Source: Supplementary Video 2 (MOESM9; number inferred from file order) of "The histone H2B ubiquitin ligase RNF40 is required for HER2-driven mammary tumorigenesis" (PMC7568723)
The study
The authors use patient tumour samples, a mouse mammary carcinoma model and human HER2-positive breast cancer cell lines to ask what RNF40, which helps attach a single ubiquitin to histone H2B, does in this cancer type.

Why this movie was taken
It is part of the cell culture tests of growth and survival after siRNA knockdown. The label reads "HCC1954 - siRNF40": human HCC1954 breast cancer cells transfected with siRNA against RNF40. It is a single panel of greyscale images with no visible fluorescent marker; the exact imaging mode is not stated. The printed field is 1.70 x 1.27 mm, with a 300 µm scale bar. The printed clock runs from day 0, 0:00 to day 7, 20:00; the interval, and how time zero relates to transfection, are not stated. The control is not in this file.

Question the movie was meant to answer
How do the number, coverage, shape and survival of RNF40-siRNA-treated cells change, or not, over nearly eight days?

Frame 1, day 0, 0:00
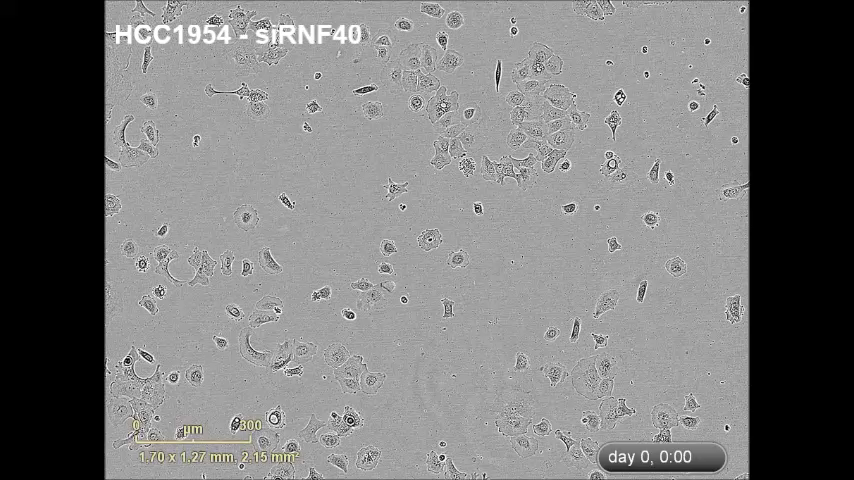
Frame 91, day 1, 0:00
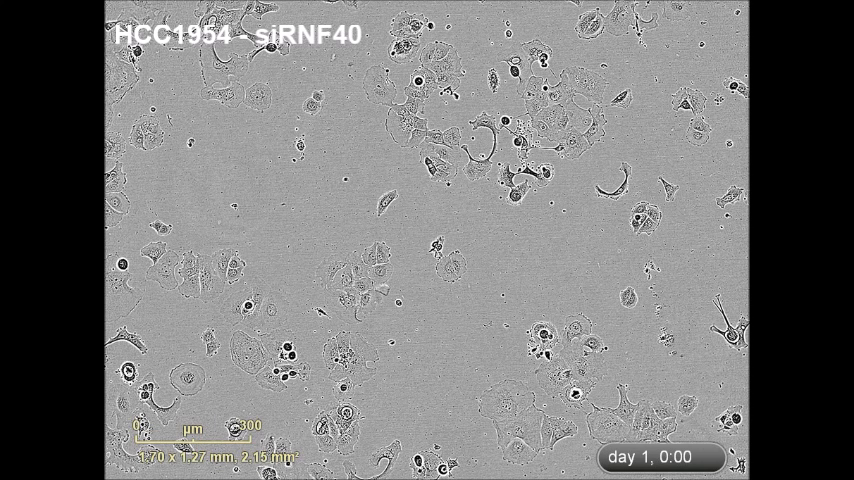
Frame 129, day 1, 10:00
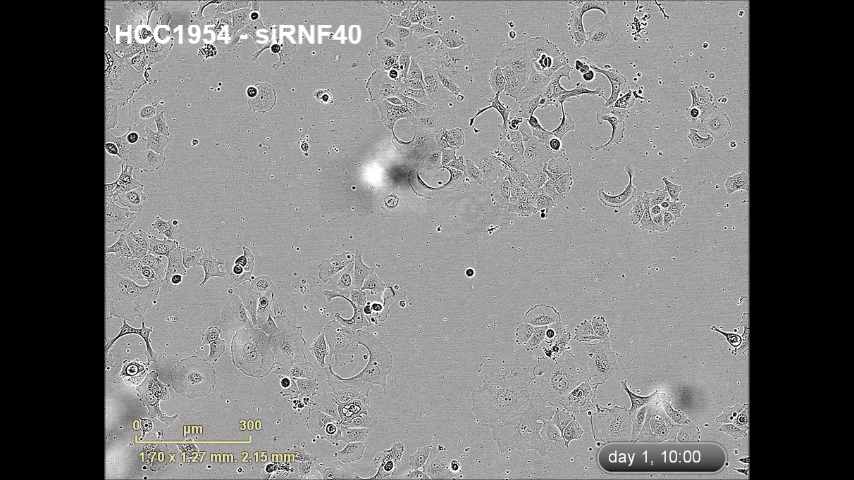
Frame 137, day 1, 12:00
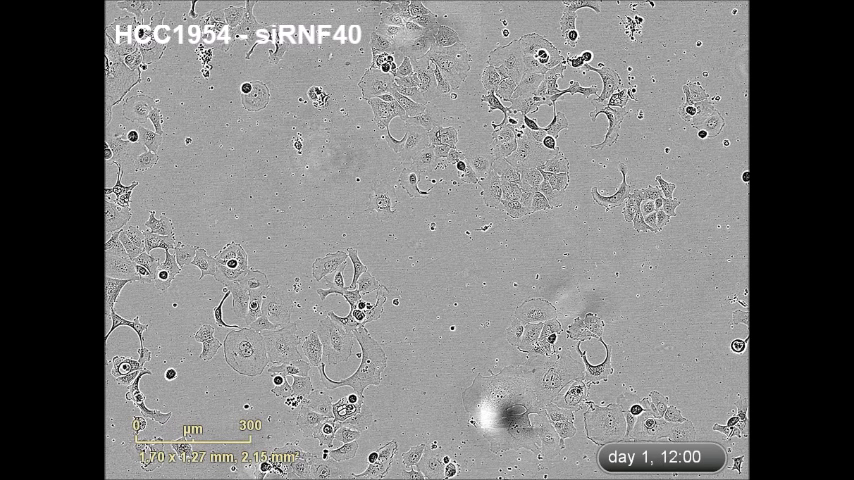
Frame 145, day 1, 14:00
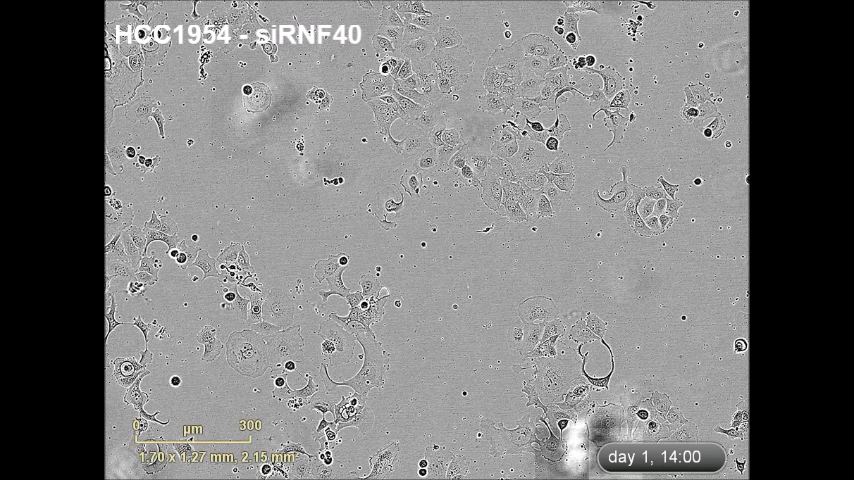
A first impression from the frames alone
Isolated group grows from one cell to about ten too quickly for simple division. Frames, as tracked in the notes: a lone cell is a pair by 4:00, about five cells by day 1, 0:00 and about ten by day 1, 10:00. The notes assign this mainly to division. Ten cells in 34 h needs more than three doublings, about 10 h each, while the line's generally reported doubling time is on the order of two days. Inference: immigration and adhesion must contribute, or the starting cell was an unresolved cluster or polyploid cell, or the count includes lobes of fewer cells. This weakens the clearest evidence that knockdown cells divide early.

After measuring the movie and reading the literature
Cell group grows partly by recruiting outside cells
One patch of RNF40-knockdown breast cancer cells that seems to grow from one cell to eight or nine in 34 hours shows one clear division and then gains rounded cells that probably came from outside, so it is not good evidence for fast division; similar additions occur in untreated-type control cells.

What cannot be shown comes first: at 2 h spacing without a nuclear label, no cell was seen travelling into the group, and the two large round cells followed on bare ground, one per movie, left without spreading. The case for recruitment is therefore inference from one group, with two supporting examples.

The observation itself holds. In real images about 2 h apart, one siRNF40 cell becomes a telophase doublet at 4:00 and a pair until 12:00. A dark round cell stands beside it from 14:00, three stand beside the pair at 22:00, and by day 1, 10:00 there are eight or nine cells. The tenth is a neighbour, separate since the start, that has come into contact.

Outside cells probably contributed (about 80%). The pair is intact at 16:00 while a round cell about 1.4 times both daughters' combined 4:00 volume sits next to it, and at 22:00 the three round cells total 3.9 times that volume. The measure can be wrong by about twofold, as the second group shows, so the first comparison is weak alone and the second is stronger. In 2 of 2 other divided siRNF40 pairs, no second division came for at least 18 h and 12 h; a search found no further usable pairs. Four isolated neighbours disappeared between 18:00 and 22:00, a possible but unproven source. Whether outsiders make up most of the final group is nearer even (about 55%), because recruits may also have divided, although the volumes at 20:00 and 22:00 do not match that neatly.

Similar additions are seen in 3 of 3 groups examined, chosen and not random: this one, a second siRNF40 group and a siCont group in which two round cells appear next to a flat cell that stays. Another control group contracts and respreads after taking in a neighbour. The behaviour is thus not particular to knockdown, and the crude turnover counts cannot say whether knockdown changes its rate.

The first reader's wider conclusion needs narrowing. This group is poor evidence for three quick divisions, but early division after knockdown is still visible: the 4:00 doublet, and two more cells that become pairs by 14-16 h.

The paper plots confluence, apoptosis and adhesion markers, not group histories. Re-attachment of viable loose cancer cells is published, and merging is a known problem for clonality. What remains is a likely HCC1954 example: a practical caution, not a new mechanism.

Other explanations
1. Pure division, cycles of about 10 h (about 8%): needs three rapid rounds; 0 of 2 comparison pairs did so. For it: only two pairs were followed, and the volume estimate is rough. 2. Recruits that then divide (compatible with the main reading, about 50%): the 20.1 um round at 20:00 could give the 17.1 and 18.1 um rounds at 22:00; against it, those two sum to 5,680 um3 versus 4,280, a third too large. 3. Replacement by an arriving clump around 2:00 on day 1 (about 20%, a form of recruitment): the sheet collapses within one interval. 4. Hidden cluster or polyploid founder (about 5%): the founder looks single, and its daughters' combined volume matches the one comparison mother cell (about 2,600 um3; n = 1). 5. Miscount of lobes as the whole cause (about 7%): edges are ambiguous by one or two cells, but eight borders are visible. 6. Clock or registration artefact (under 2%).

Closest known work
Nearest: PMC8124513 (opened in passages): floating C33a, SW620 and HeLa cells are shed, mostly around division, and can suddenly re-attach in time-lapse; MDA-MB-231 said to behave similarly, MCF-7 and BT-20 much less. Left over: a likely example in HCC1954, joining existing small groups; re-attachment itself is not new. PMC11187114 (opened): drug-detached MCF-7 and MDA-MB-231 cells re-attach after re-seeding; detachment there is induced. PMC6814789 (opened): stem cell colonies re-aggregate or merge, so size misreports founder number; same trap, different cells and route. PMC5007379 (abstract a check, passages): RNF20/40 loss gives spindle defects and arrest; not about group growth. No HCC1954 doubling time was seen in the search results returned.

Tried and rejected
Went against or did not help: (a) 0 of 2 round cells on bare ground spread. (b) Round-cell volume changed nearly twofold in 2 h in the second group, weakening size arguments based on one cell. (c) A doublet search for more division intervals found only one siRNF40 doublet (the focal one) and one siCont doublet, which sat beside a persisting flat cell and so was probably not that cell's division; division interval therefore rests on 2 pairs. (d) Turnover counts, gains 91 against 36 and losses 92 against 40 in siRNF40 and siCont, contain debris and edge entries; not used for any knockdown claim. (e) First masks failed, with coverage up to 92% from filling the black border. (f) Diameters in a check were rescaled in a check.

